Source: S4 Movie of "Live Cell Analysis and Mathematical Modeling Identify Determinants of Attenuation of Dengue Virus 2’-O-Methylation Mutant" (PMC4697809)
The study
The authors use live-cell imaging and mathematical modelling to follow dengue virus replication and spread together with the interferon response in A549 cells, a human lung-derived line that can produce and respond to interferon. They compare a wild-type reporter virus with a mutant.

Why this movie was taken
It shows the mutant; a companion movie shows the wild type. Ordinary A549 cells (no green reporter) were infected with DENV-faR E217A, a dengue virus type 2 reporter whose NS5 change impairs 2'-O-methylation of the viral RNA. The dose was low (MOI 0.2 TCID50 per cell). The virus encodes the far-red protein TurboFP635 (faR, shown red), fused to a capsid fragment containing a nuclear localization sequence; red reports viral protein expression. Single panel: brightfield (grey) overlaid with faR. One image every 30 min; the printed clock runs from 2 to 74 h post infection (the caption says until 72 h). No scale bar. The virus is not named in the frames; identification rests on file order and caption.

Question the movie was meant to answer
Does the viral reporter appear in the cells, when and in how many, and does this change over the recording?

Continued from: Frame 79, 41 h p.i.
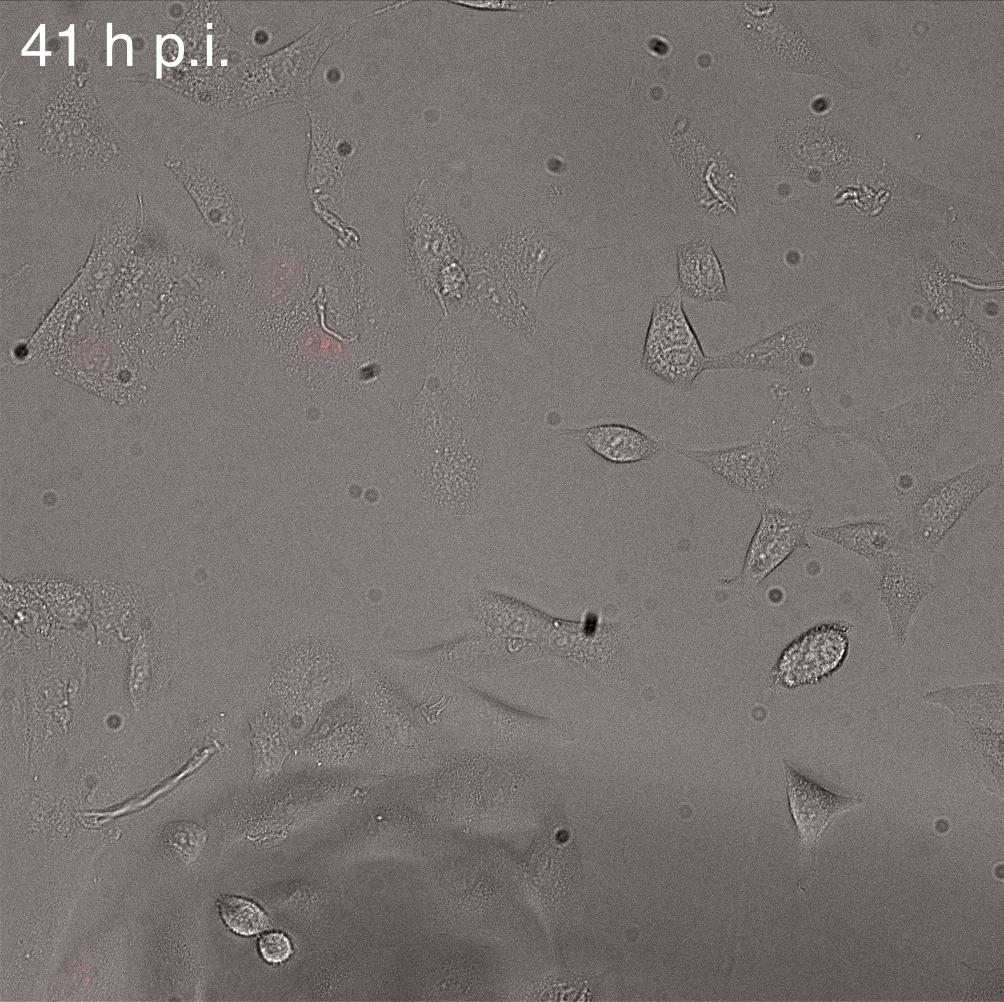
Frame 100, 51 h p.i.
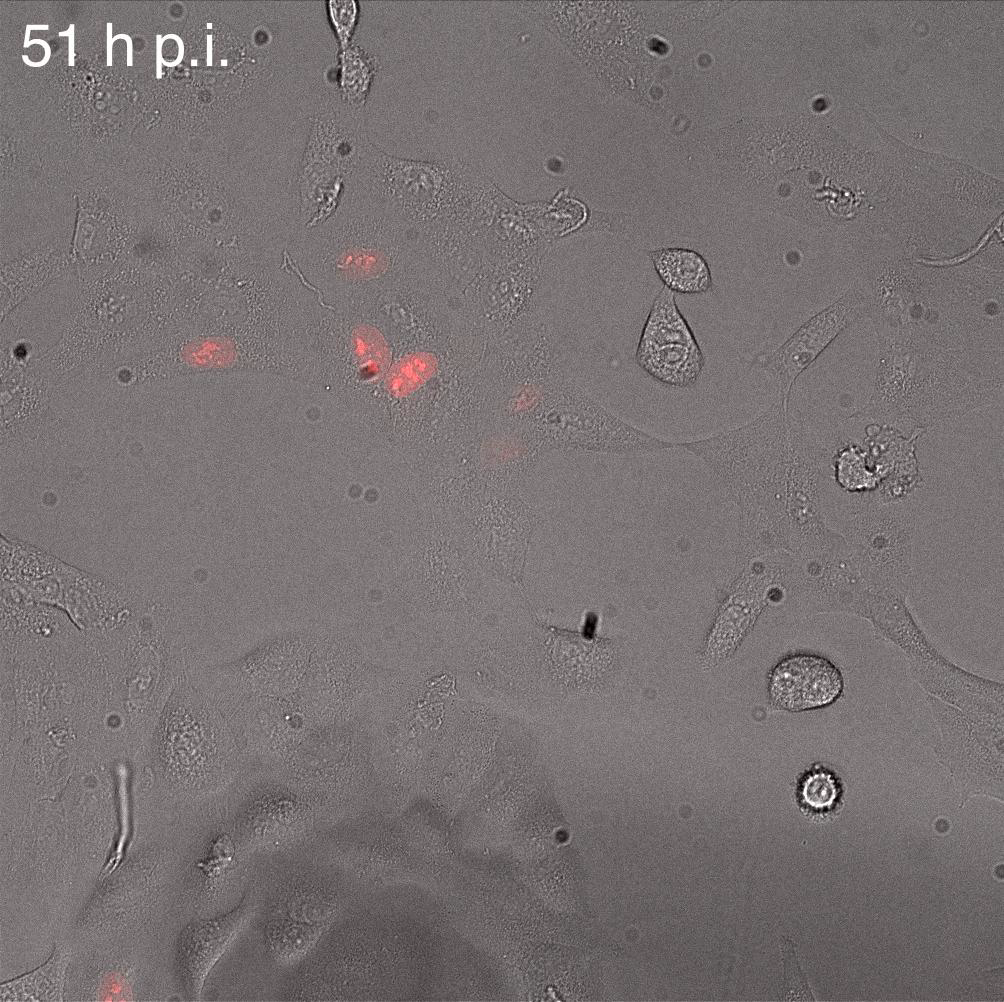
Dengue translation has built up in a small cluster of A549 cells. By 51 h, TurboFP635 fills seven oval nuclei: four are bright in the left-central group, two are dim beside it, and one lies at the lower-left edge. Four of these continue the weak patches of 41 h, and their rise is stronger expression in the same cells. Three are newly detectable: one bright nucleus from about 42 h and the two dim neighbours from about 43 and 48 h. These could be slower first infections or local spread. The touching bright pair are two separate cells that crawled together over the last few hours, neither recent sisters nor one binucleate cell. Brighter nuclear spots are probably nucleoli, where dengue capsid accumulates in other work (PMC3164731). The mutant thus sustains protein production here, though most cells remain negative.

Above them, a faR-negative cell rounds, divides and starts respreading within about an hour. On the right, another negative cell contracts and, half an hour later, is two rough, blebbing lobes pinched against each other. That pattern fits cytokinesis with vigorous blebbing, as in other dividing cells here, better than apoptosis. A small spiky rounded body stays round for over three hours; it comes from a division at 47 h whose two daughters drew back together instead of respreading, suggesting failed cytokinesis or stress.

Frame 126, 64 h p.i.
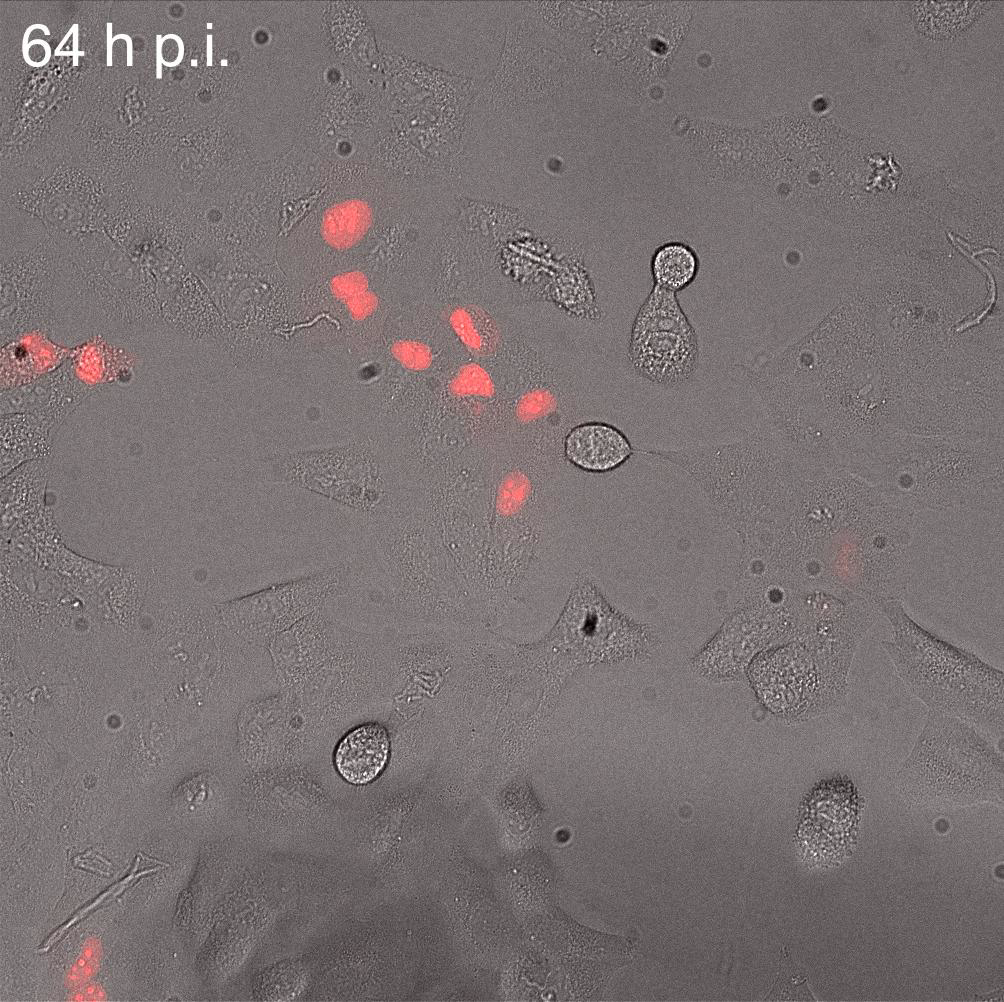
Dengue-positive A549 cells are multiplying, and that accounts for nearly all of the rise in positive cells. Four infected cells divide between 51 and 64 h: one of the bright touching pair and the lower-left cell at about 55 h, the other of the pair at about 57 h, and the left-edge cell at about 63 h. Each splits within about half an hour of rounding, often with surface blebs, and both daughters carry TurboFP635. The reporter spreads through the cell at rounding, probably as the nuclear envelope breaks down, and is then drawn back into the daughter nuclei.

Seven clear positive nuclei thus become eleven, exactly the four added by division, without new virus entry. The exception is one faint nucleus in the right-hand group, detectable from about 52 h and slowly brightening. It is probably a later infection, seeded by released virus or simply slow. Exposure-like flicker prevents comparing brightness between single frames.

Most cells stay faR-negative. One above the cluster divides through a blebbing stage; two others round up, probably entering mitosis. Continued growth beside infection fits limited spread, but does not show that interferon causes it.

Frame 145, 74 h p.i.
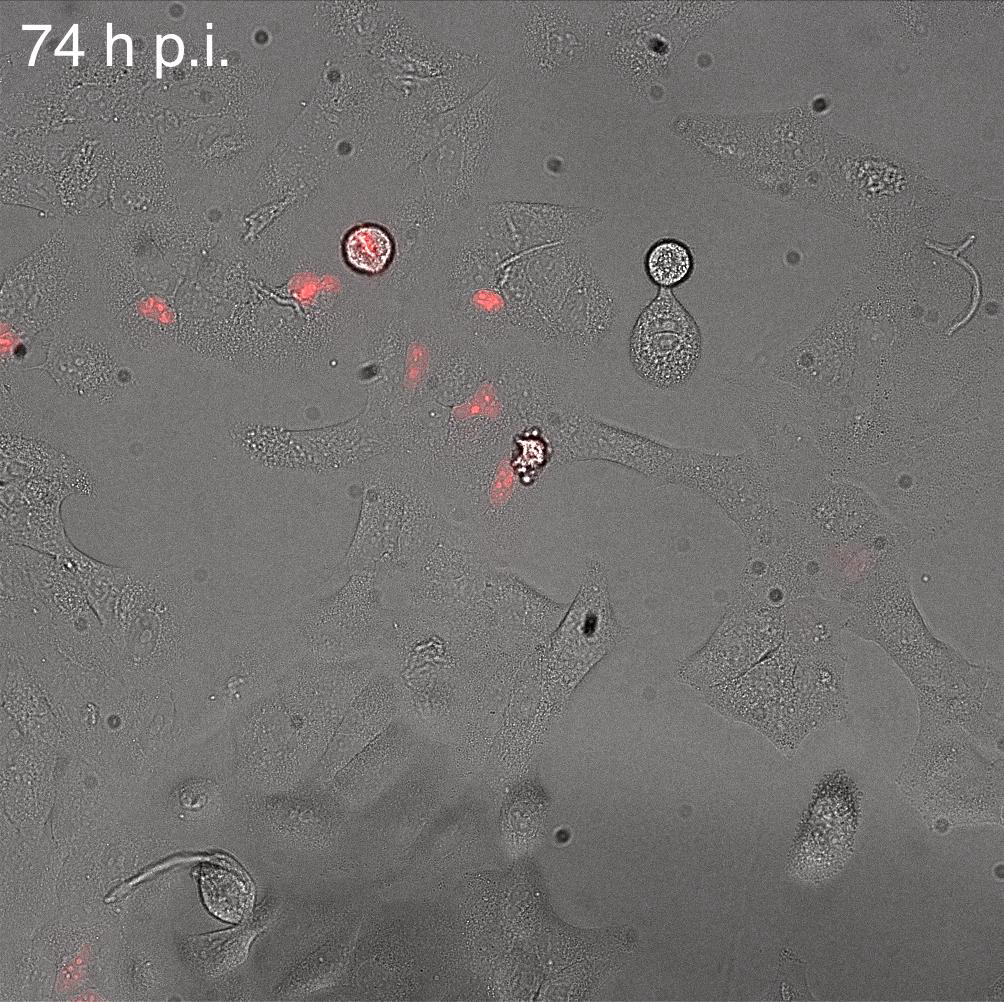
Infection has nearly levelled off in this field: the eleven clear TurboFP635-positive cells of 64 h are all still accounted for at 74 h, one of them dying. The faint nucleus in the right-hand group keeps brightening, to about one and a half times its 64 h level, yet stays far below the others. A still fainter patch beside it recurs from 64 h on and may be one more late infection. One daughter of the infected left-edge division has moved inward, still positive.

Infected cells now diverge in fate. The positive cell next to the cluster's lowest nucleus is flat at 71.5 h, shrunken and blebbing half an hour later, and condenses into a dark, beaded remnant, probably apoptosis; virus may be the cause, but this movie cannot show it. The uppermost infected cell rounds by 72.5 h. Its reporter spreads through the cell but leaves a central bar at 72.5 and 74 h, less distinct in between, probably some capsid-fused protein on metaphase chromosomes. It has not divided after about 1.5 h, whereas the four earlier infected dividers split within about half an hour of rounding, suggesting slow or stalled mitosis.

Meanwhile a negative left-edge cell divides and respreads. The pair left by the three-way division of 24 h stays together and undivided to the end, the larger partner still with two nuclei. The mutant therefore expresses protein and persists but spreads little; these frames alone cannot credit interferon.

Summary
A549 cells can both host dengue virus and suppress it. The virus translates and copies its RNA on ER membranes, and TurboFP635 collects in the nucleus as viral protein accumulates. The E217A genome lacks 2'-O-methylation; in other work such RNA is sequestered by IFIT1 and kept from translation (PMC3789756), and in some coronaviruses it also alerts MDA5 (PMC10485632). Here, sparse cells crawled and divided without reporter, growing from about twenty to thirty-five by 17 h. One cell divided three ways at about 24 h, and a furrow then regressed, leaving a binucleate cell that never divided again. Reporter first rose above background at about 36 h in one cell and by 39 h in four. By 51 h it filled seven nuclei, mostly in one central cluster. Four of these seven cells then divided, at about 55, 55, 57 and 63 h, giving eleven positive cells by 64 h. Only one faint nucleus, from about 52 h, and a doubtful fainter patch, from 64 h, were added otherwise. All eleven were still accounted for at 74 h: one was dying, one had rounded without dividing, and most neighbours stayed negative while multiplying. The mutant therefore expresses protein but remains confined to a minority of cells.

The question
Yes, the viral reporter appears, and it changes over time. It is absent until about 36 h, present in four cells at 39–41 h, in seven at 51 h, and in eleven clear cells plus one faint at 64 and 74 h. Onset, rise and late levelling are answered clearly for this field, although flicker limits comparisons of brightness. Spread is also largely answered: the rise from seven to eleven is inheritance by daughters, and at most a few late, weak cells can be new infections. The three nuclei that became visible between 42 and 48 h could be slow first infections or spread. In the companion wild-type movie at the same dose, reporter appears at about 24 h, roughly twelve hours earlier, and at 69 h covers about 10% of the field against about 3% here. That fits an impaired mutant, but it compares one field with one field. Whether interferon or IFIT1 causes the difference is not answered, because neither is reported here.

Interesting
First, infected cells pass reporter to daughters: four infected divisions were seen, and together they account for the whole rise in clear positive cells after 51 h. I am confident of this for this field. Automated lineage tracking in many fields, with antibody blocking of released virus, would show how general it is.

Second, the uppermost infected cell rounded by 72.5 h, showed a central bar of reporter, and had not divided about 1.5 h later, although the four earlier infected dividers split within about half an hour of rounding. In other work dengue capsid binds histones (PMC3164731), so capsid-fused protein may sit on mitotic chromosomes, and infection may delay mitosis. The bar is moderately convincing; the delay is one cell, and recording stops. A DNA dye, a TurboFP635-NLS control without capsid, and mitotic timing in many cells would test both.

Third, bright spots within positive nuclei are probably nucleoli, while reporter level differs strongly between cells. The spots could reflect capsid-driven targeting, and the variation could reflect infection timing or innate response. Confidence is moderate and low, respectively. Fibrillarin staining, and reporter tracking with an interferon-response reporter or JAK inhibitor, would help.

